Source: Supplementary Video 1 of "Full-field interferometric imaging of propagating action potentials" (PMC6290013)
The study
The authors use quantitative phase microscopy, a label-free interferometric method, to test whether cultured mammalian cells change shape during action potentials, with a transparent multielectrode array recording electrical spikes at the same time.

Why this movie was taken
It is the basic spike-triggered average recording. A near-confluent culture of HEK-293 cells expressing the sodium channel NaV1.3 and potassium channel Kir2.1, which spike spontaneously at about 5 Hz, was imaged in transmission at 1,000 frames per second at 29 °C. Movies from 5,130 events were aligned to electrical spikes and averaged; time 0 is the spike on a reference electrode. Colour gives optical phase change in mrad relative to a reference frame (red positive, blue negative, white zero; scale -0.8 to 0.8), interpreted as thicker or thinner cell. The mean of each phase image was subtracted. Black discs are apparently masked electrode sites (about 30 µm spacing). The paper notes a floating cell and an area of detached cells in this field. Field 159 × 99 µm, axes in µm; clock in ms.

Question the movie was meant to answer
Does optical phase change around the time of an electrical spike, and if so where, with what sign and with what time course?

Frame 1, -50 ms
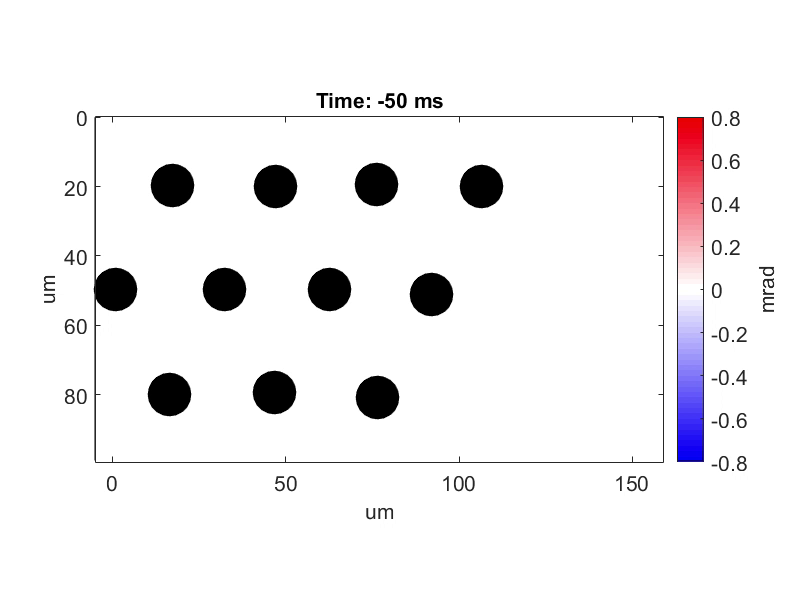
The system is a near-confluent sheet of HEK-293 cells made excitable with just two channels. Kir2.1 holds the resting membrane near the potassium equilibrium potential, and NaV1.3 opens on depolarization to drive the spike; sodium-channel inactivation and potassium efflux then bring the voltage back. In other work, HEK cells are coupled by gap junctions, so a spike can spread from cell to cell and the sheet probably fires almost as a unit, which is what would let one reference electrode time the whole field.

The experiment asks whether this voltage swing also moves the cell. Membrane tension depends on the charge across the membrane, so depolarization could slightly reshape a soft cell held by its cortex and adhesions; ion-driven water entry is another, probably slower, possibility. The sub-milliradian scale implies height changes of roughly nanometres, hence the averaging over 5,130 spikes.

At -50 ms the sheet should be between spikes, since firing at about 5 Hz puts the previous one some 200 ms before time 0. The map is uniformly zero outside the masked electrodes, without even residual noise, so this is probably the reference frame itself. It sets a baseline for change and does not by itself show that the cells are still; cell outlines and resting thickness are subtracted away.

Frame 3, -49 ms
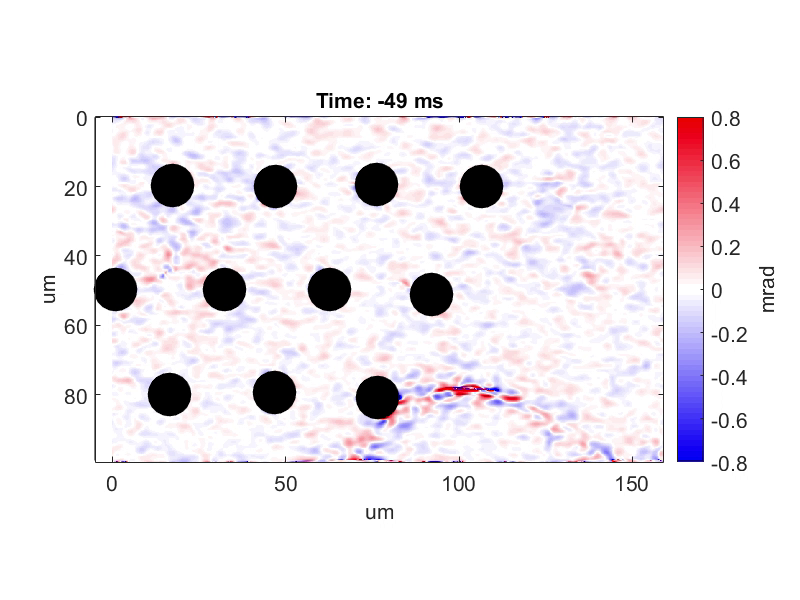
The attached sheet appears electrically and mechanically quiet here, as expected well before the spike. Across most of the field the cells show only faint, fine-grained patches of both signs, mostly within 0.1 to 0.2 mrad, with no whole cell rising or sinking. This is probably the residual noise of the average, equivalent to roughly a nanometre or less of height, and any spike-linked deformation must exceed it. Its appearance supports the earlier reading that -50 ms was the reference frame.

The exception is an arc beside the last electrode of the lowest row, where thin positive and negative bands sit side by side and reach the scale limits. It spans about 75 µm, too wide for one rounded HEK cell, so it is probably the steep border of the detached cells. Poorly anchored material can wobble there, and a tiny sideways shift of a steep edge gives paired signs without any thickness change; phase-unwrapping errors could add to it. With the spike still 49 ms away, I would not read it as a voltage response.

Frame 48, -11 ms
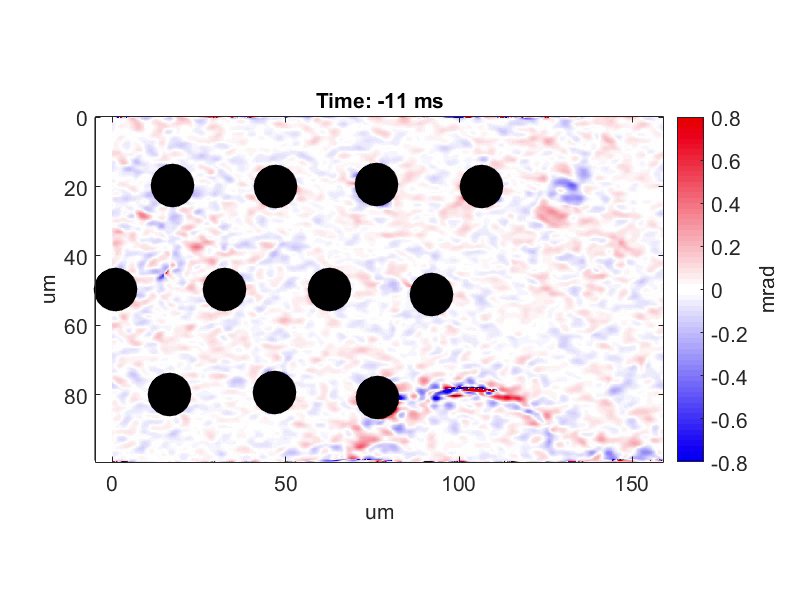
The attached sheet has still not made a coordinated shape change 11 ms before the spike. Most cells remain within the earlier noise range. Any slow depolarization leading toward NaV1.3 threshold, plausible in a spontaneously firing sheet, has therefore produced no clear field-wide deformation.

One local change does build up. Beyond the last electrode of the top row, a cell-sized spot turns negative on one side and positive on the adjoining side, faintly by -24 ms and more strongly by -11 ms, reaching about 0.2 to 0.4 mrad. Opposite signs side by side suggest that a rounded object is shifting or tilting, rather than changing volume; this is possibly the floating cell. Random drift should largely cancel over 5,130 events, so the motion may be partly locked to the spike cycle, such as slow recovery from the previous spike, or a systematic drift.

The arc at the probable detached-cell border flips sign irregularly without a trend, which supports treating it as instability there.

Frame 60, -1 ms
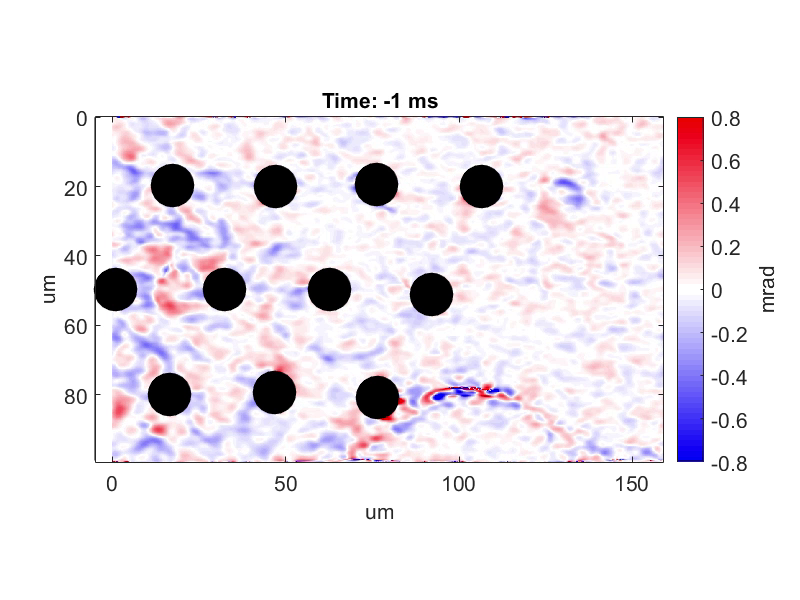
The sheet's first coordinated deformation begins within the last 2 to 3 ms before the reference spike, in the cells around the leftmost electrodes. These cells are near baseline at -3 ms, with faint hints at most; by -1 ms, cell-scale thicker patches lie beside thinner bands, often at 0.3 to 0.5 mrad. The response weakens past the second electrode of each row, and cells farther right remain quiet.

This side probably depolarized first, as NaV1.3 current spread through coupled neighbours and the wave travelled toward the rest of the field. Leftward cells being more deformable is an alternative, which later frames can test. This refines my earlier "fires as a unit": the sheet may fire in sequence over milliseconds.

The mixed signs suggest material redistributing within cells, perhaps rounding as membrane tension changes, more than net swelling, for which this onset is probably too fast. Mean subtraction hides any uniform height change. The possible floating cell and the detached-cell border show no matching onset.

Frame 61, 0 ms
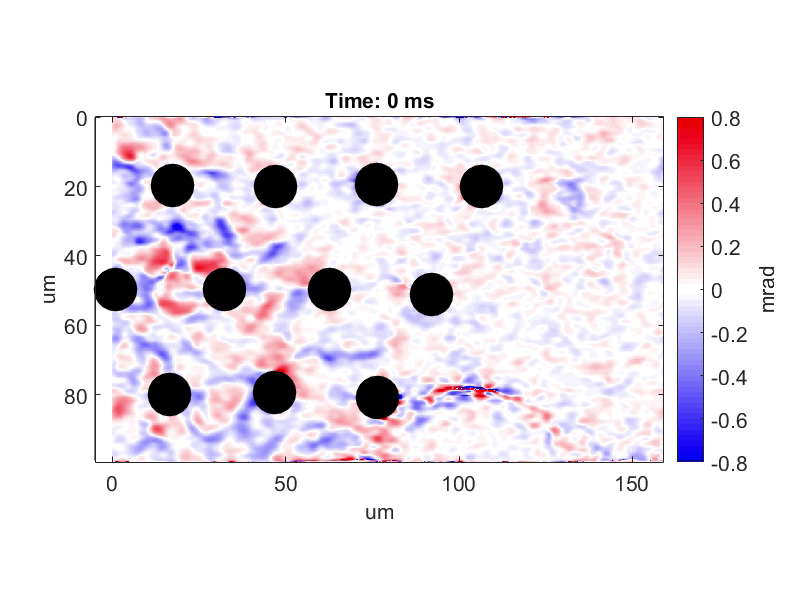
The sheet is now in the spike's rising phase, and the cells deform further while the response spreads away from the leftmost electrodes. Cells there keep the same thick and thin regions they had at -1 ms, but several strengthen to about 0.5 to 0.7 mrad, as expected if each cell is being driven along a fixed shape change by its changing voltage. Random noise would rearrange instead.

Cells around the second and third electrodes of the middle and lower rows are joining: thicker patches strengthen between these electrodes, and a faint thinning band deepens into a continuous strip, possibly a cell margin. Cells farther right remain near noise. This supports a travelling depolarization, with the visible edge advancing some 30 µm in 1 ms, roughly a few centimetres per second. Simultaneous growth of a weaker response is still possible, because some features were faintly present earlier.

Thick regions beside narrow thin bands fit slight rounding under rising membrane tension. The possible floating cell shows no comparable growth.

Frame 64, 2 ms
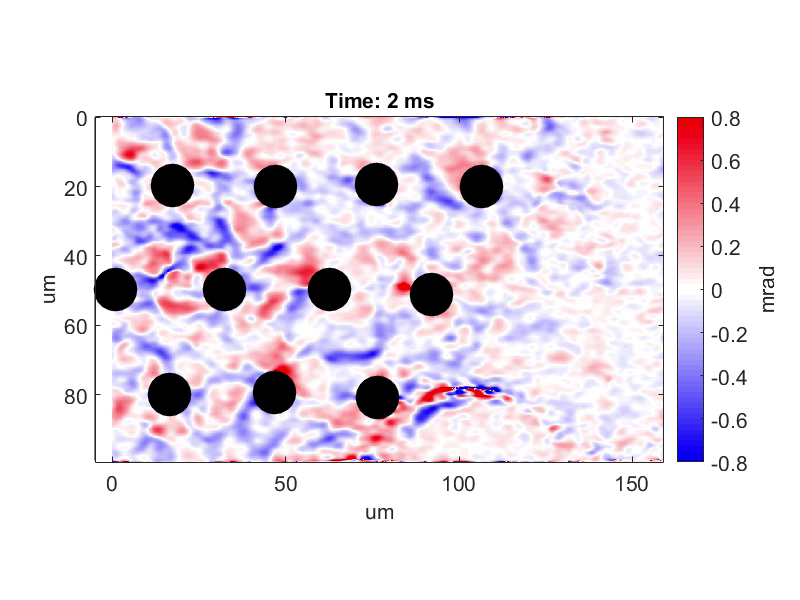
The depolarization is now reaching cells across about three-quarters of the field, and they deform in sequence. Cells around the leftmost electrodes keep their pattern of thick and thin regions and strengthen little, so they are probably near their peak shape change. Cells farther along grow out of noise: at 1 ms a compact thick spot beside the last electrode of the middle row intensifies, and by 2 ms cells next to the last top-row electrode show a thick patch bordered by a thin band. Cells beyond remain mostly near baseline.

This staggered onset favours a travelling wave over weaker simultaneous growth, at roughly 30 µm per ms. It also weakens the idea that only the leftward cells are deformable. Gap-junction current recruiting NaV1.3 in successive neighbours is the likely carrier: HEK-293 cells have their own connexins 43 and 45 (PMC11346430), and voltage dyes show waves of about 2 cm/s in sheets of this NaV1.3/Kir2.1 type at room temperature (PMC3877367).

At the near end of the detached-cell border, paired bands strengthen steadily over these 2 ms, so attached cells may now be pulling that edge, although its earlier instability calls for caution. The faint, even rise inside the border may be a mean-subtraction offset rather than thickening.

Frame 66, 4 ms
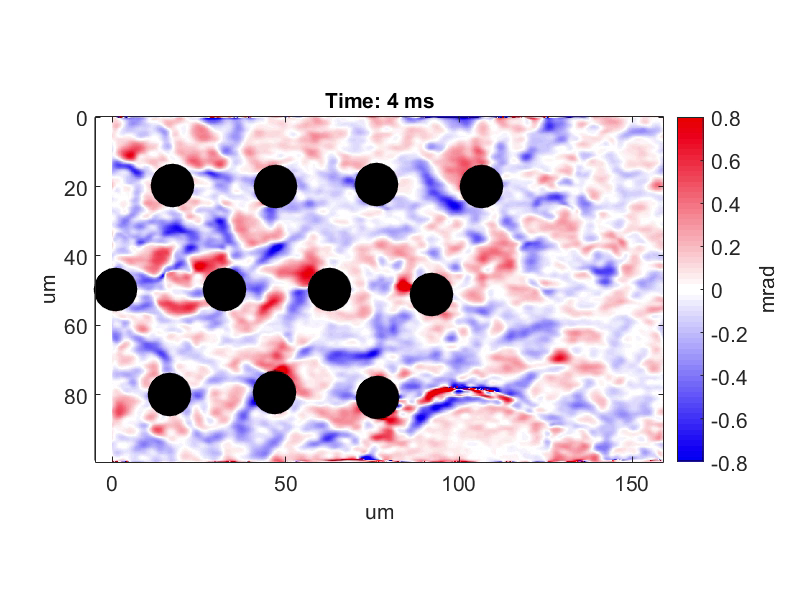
The depolarization now appears to have reached the far side of the sheet, so nearly all attached cells are deforming together. Cells beyond the last electrodes, near baseline at 2 ms, develop thick and thin regions at 3 ms that strengthen in place by 4 ms, mostly to 0.2 to 0.4 mrad, with one compact thick spot beyond the detached-cell border reaching about 0.6. This late recruitment fits a wave still moving at about 30 µm per ms (3 cm/s), crossing the field in some 4 to 5 ms, and rules out an unresponsive far side.

Cells around the leftmost electrodes largely hold their pattern some 5 ms after onset, so they have probably not repolarized. Kir2.1 closes on depolarization, which in other work on such cells lengthens the spike (PMC3877367).

Inside the detached-cell border, the phase stays smooth and without cell-scale patches, but its level has risen by about 0.07 mrad while the mean over attached cells has fallen by about 0.02. If this is bare substrate that does not respond, mean subtraction implies that attached cells lose slightly under 0.1 mrad on average, which argues against net swelling.

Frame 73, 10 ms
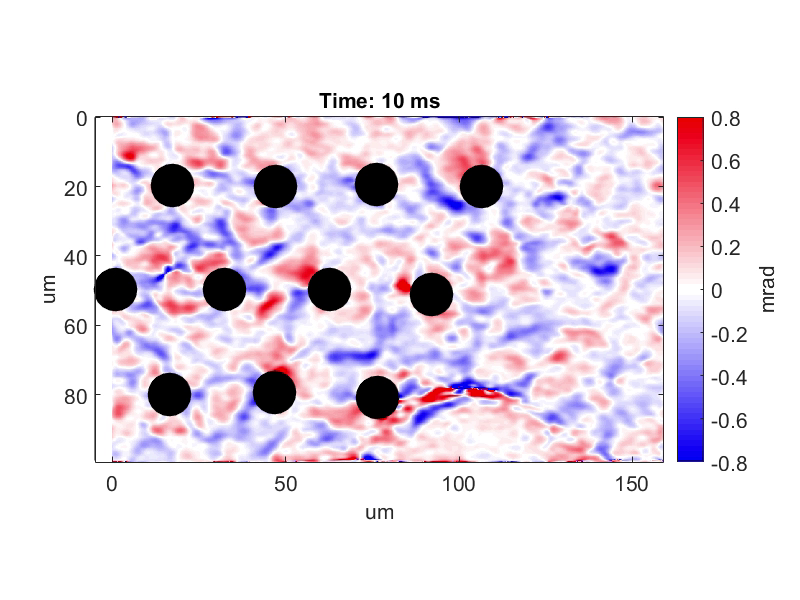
The sheet has moved from recruitment into a sustained phase: cells hold the shape they took during the rising phase, with no new front and no general reversal of sign. The thick patch and thin band beside the last top-row electrode, and the strip between the middle and lower rows, barely change over these 6 ms. Probably most cells remain depolarized, with little Kir2.1 current to repolarize them; slow viscoelastic recoil of the cortex could also hold the shape after voltage begins to fall.

Cells around the leftmost electrodes, which deformed first, keep their pattern but some patches fade slightly, by about a tenth. Their recovery may be starting, though the change is modest.

At the far side, a thin region with a thick neighbour strengthens through 8 to 10 ms. This could be late-firing cells or the possible floating cell shifting, since paired signs fit both.

Along the detached-cell border, the finest lines still flicker, but the broader thick and thin bands at its near end hold steady at about 0.3 to 0.5 mrad. This sustained change on the sheet's time course supports attached cells pulling on that edge, or the edge itself being part of responding cells.

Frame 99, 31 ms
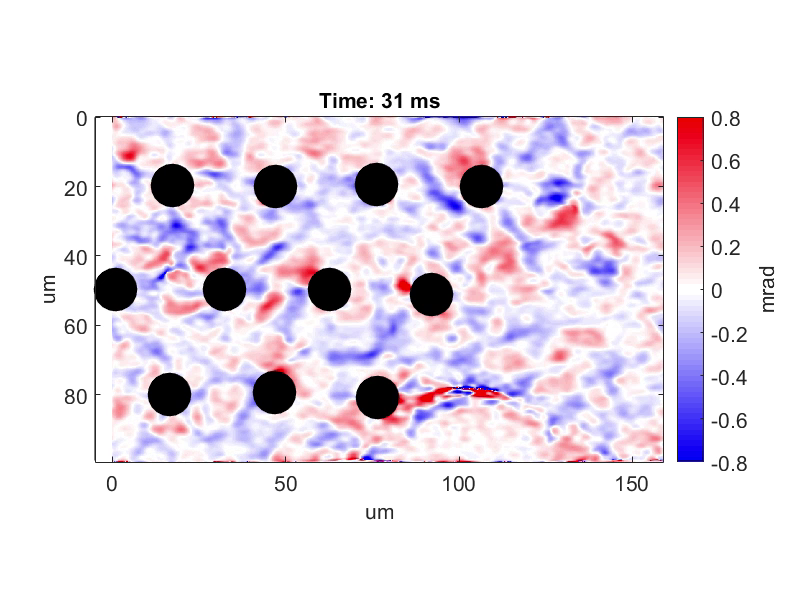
The sheet is slowly relaxing along the shape change it made on the way up. Cells around the leftmost electrodes fade most, many patches falling from about 0.5 to 0.3 mrad, while their thick and thin regions stay in place without reversing. Farther along, the thick patch beside the last top-row electrode weakens only slightly, and the compact spot beside the last middle-row electrode remains strong. Recruitment took milliseconds, but recovery takes tens: probably Kir2.1 repolarizes the membrane gradually as NaV1.3 inactivates, and cortical viscosity could add delay. Phase alone cannot separate the two.

Beyond the last top-row electrode, a thin-and-thick pair instead strengthens from about 17 ms, to roughly 0.5 to 0.7 mrad. It sits where the paired signs appeared before the spike, so this is probably the floating cell shifting on its own time course. The other far-side pair, which I had suggested might be that cell, weakens somewhat after 20 ms and more likely belongs to attached, late-firing cells.

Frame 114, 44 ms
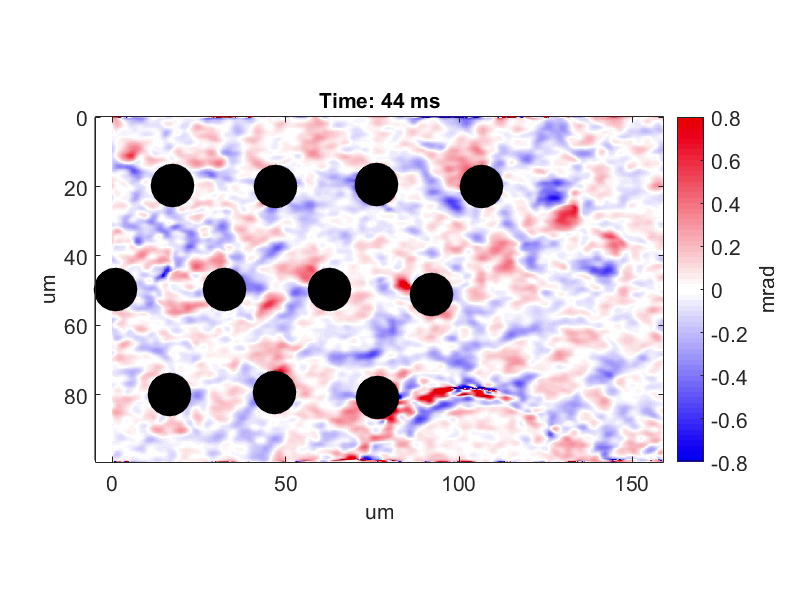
Recovery has now spread across most of the sheet, and the cells are returning toward their pre-spike shape without overshooting it; averaged over the field, about two-thirds of the deformation remains. Around the leftmost electrodes, most patches drop to about 0.2 to 0.3 mrad, roughly half their peak. The thick cell region beside the last top-row electrode and its thin band, which had barely weakened by 31 ms, now fade clearly too, as does the strip between the middle and lower rows. Later-recruited cells thus seem to recover later, though no sharp recovery front crosses the field.

As voltage falls, Kir2.1 block should lift and hasten repolarization. The gradual fade may therefore reflect spikes of varying duration blurred by averaging, or slow recoil of the cortex.

The compact spot beside the last middle-row electrode stays strong, so its recovery lags. The possible floating cell has held nearly steady since about 28 ms, its paired signs persisting while attached cells relax, which supports a separate, probably passive motion.

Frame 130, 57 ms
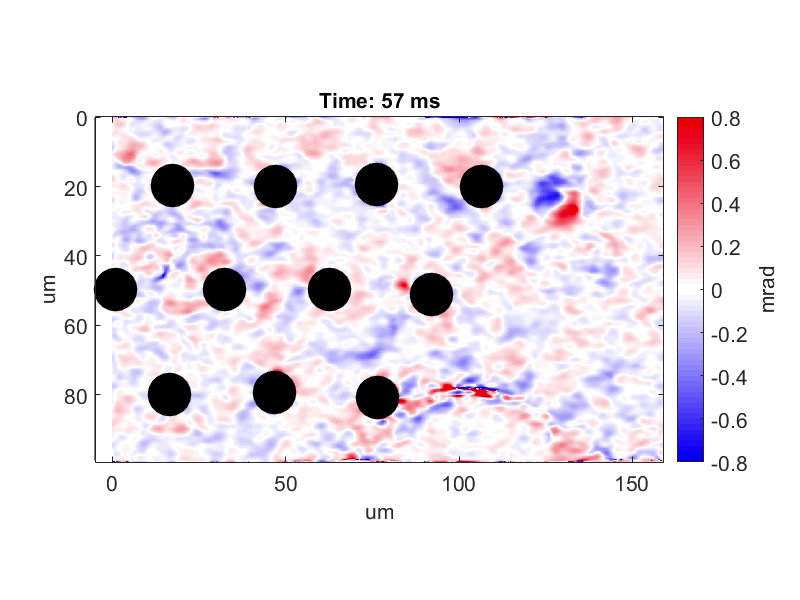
The attached sheet is about halfway back to its pre-spike shape: nearly half of the deformation remains, and even the slowest cells are now recovering. The compact thick spot beside the last middle-row electrode shrinks and weakens by 57 ms but keeps about 60% of its strength. Late-recruited cells on the far side lose much of their thin-and-thick pair, and the thick region beside the last top-row electrode fades to about half. The remaining pattern stays in place without reversing sign, so the deformation looks largely reversible. If Kir2.1 has already restored the resting potential, the cortex is recoiling slowly; if not, repolarization itself is slow or varies in timing between the averaged spikes. Phase cannot tell these apart.

The possible floating cell does the opposite: its paired signs strengthen again to about 0.7 to 0.8 mrad after being steady near 28 to 44 ms. Its motion therefore lags the sheet, which fits either a loosely held cell that is tugged and follows slowly, or drift unrelated to voltage.

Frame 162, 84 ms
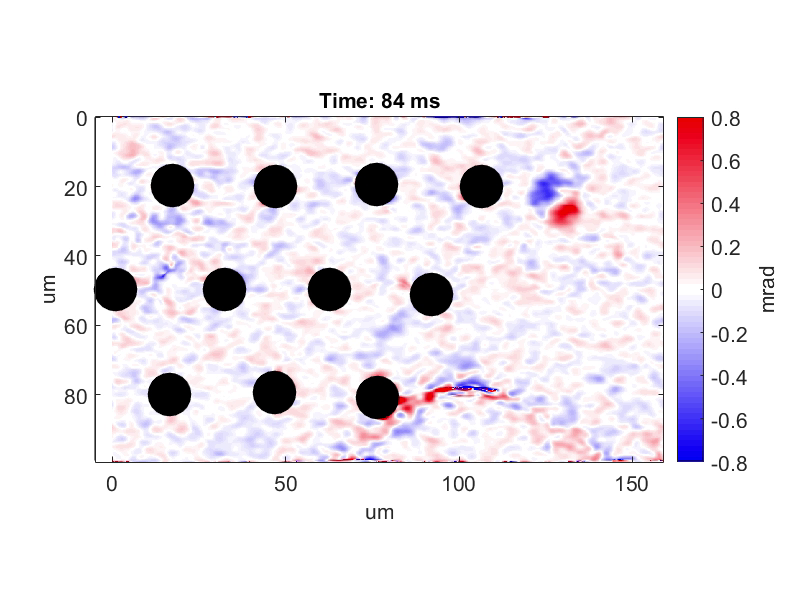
The attached sheet is in the last part of its recovery: by 84 ms about a fifth of the deformation remains, spread so thinly that most cells are hard to tell from residual noise. The remnants fade in place, gradually and without overshoot: the thick region beside the last top-row electrode sinks to noise, the strip between the middle and lower rows keeps about 0.1 mrad, and the compact spot beside the last middle-row electrode weakens with some flicker. Because the whole pattern shrinks together, the remnants at 57 ms were probably late repolarization or cortical recoil more than drift. Recruitment took about 5 ms, but recovery is half done only at 50 to 60 ms and still has a tail now, so the cells should be mechanically reset before the next spike at 5 Hz, with Kir2.1 presumably holding the resting potential.

The possible floating cell peaks near 70 ms and has begun to ease by 84 ms, which fits a lagging motion better than steady one-way drift. The bands along the near part of the detached-cell border also fade in parallel with the sheet, although its finest lines stay erratic.

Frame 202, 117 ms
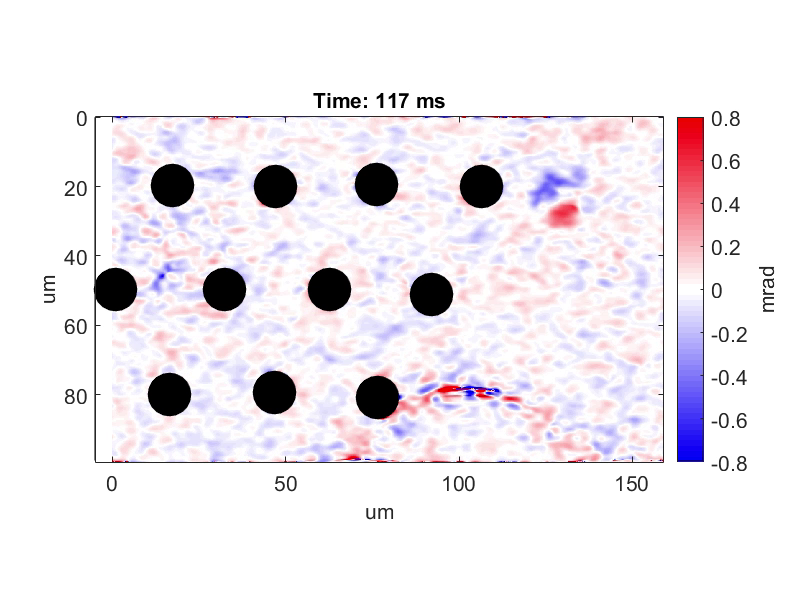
The attached sheet reaches near-rest, its cells probably held near the resting potential by Kir2.1 while NaV1.3 is available again for the next spike. Most cells show only residual noise, and about a tenth of the deformation is left. The thin region between the last middle- and lower-row electrodes levels off near 0.1 mrad instead of vanishing, and the compact spot beside the last middle-row electrode only flickers. No second deformation or overshoot follows, so the shape change so far is a single response per spike, reversible to within about 10%. A small thin streak near the first middle-row electrode appeared with the spike and persists at about 0.2 to 0.3 mrad in its core, so a cell margin there may recoil very slowly or have settled slightly.

The possible floating cell is now slowly reversing: its thick side falls from about 0.7 to 0.5 mrad and its thin side becomes weaker and more ragged. A rise after the spike followed by a slow return makes motion locked to the spike cycle likelier, perhaps because a loosely tethered cell is tugged by its neighbours and follows with a long viscous lag, although its growth before the spike remains unexplained.

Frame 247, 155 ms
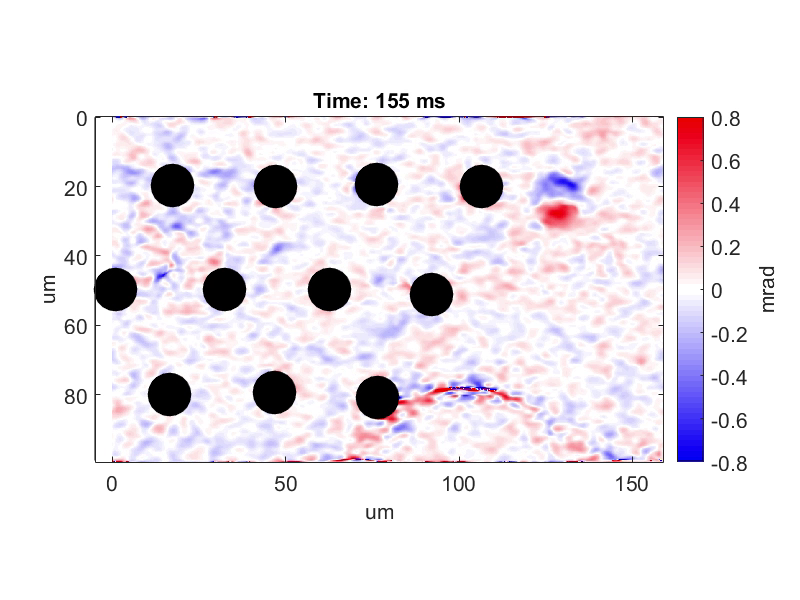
The attached sheet stays near mechanical rest until about 150 ms, and then its leading cells begin to move again. From 152 to 155 ms, faint thick and thin patches return around the leftmost electrodes, chiefly beside the lower row, at up to a fifth of their first-spike strength, while far-side cells stay at baseline. The same side thus leads, and NaV1.3 there has probably recovered enough to fire. At about 5 Hz the next spike was due near 200 ms, so at least some cycles are shorter; because every interval differs slightly, these first movements are probably the earliest spikes of a spread rather than a weak response in every cycle.

The possible floating cell strengthens again: its thick side, weak near 120 ms, rises to about 0.7 to 0.8 mrad by 148 ms and then slips back, while its thin side becomes more compact. A similar rise and small dip came before the first spike. That keeps a cycle-locked motion open, for example one paced by the previous spike; passive wandering of a loosely held cell, accumulating from the reference frame onward, fits too.

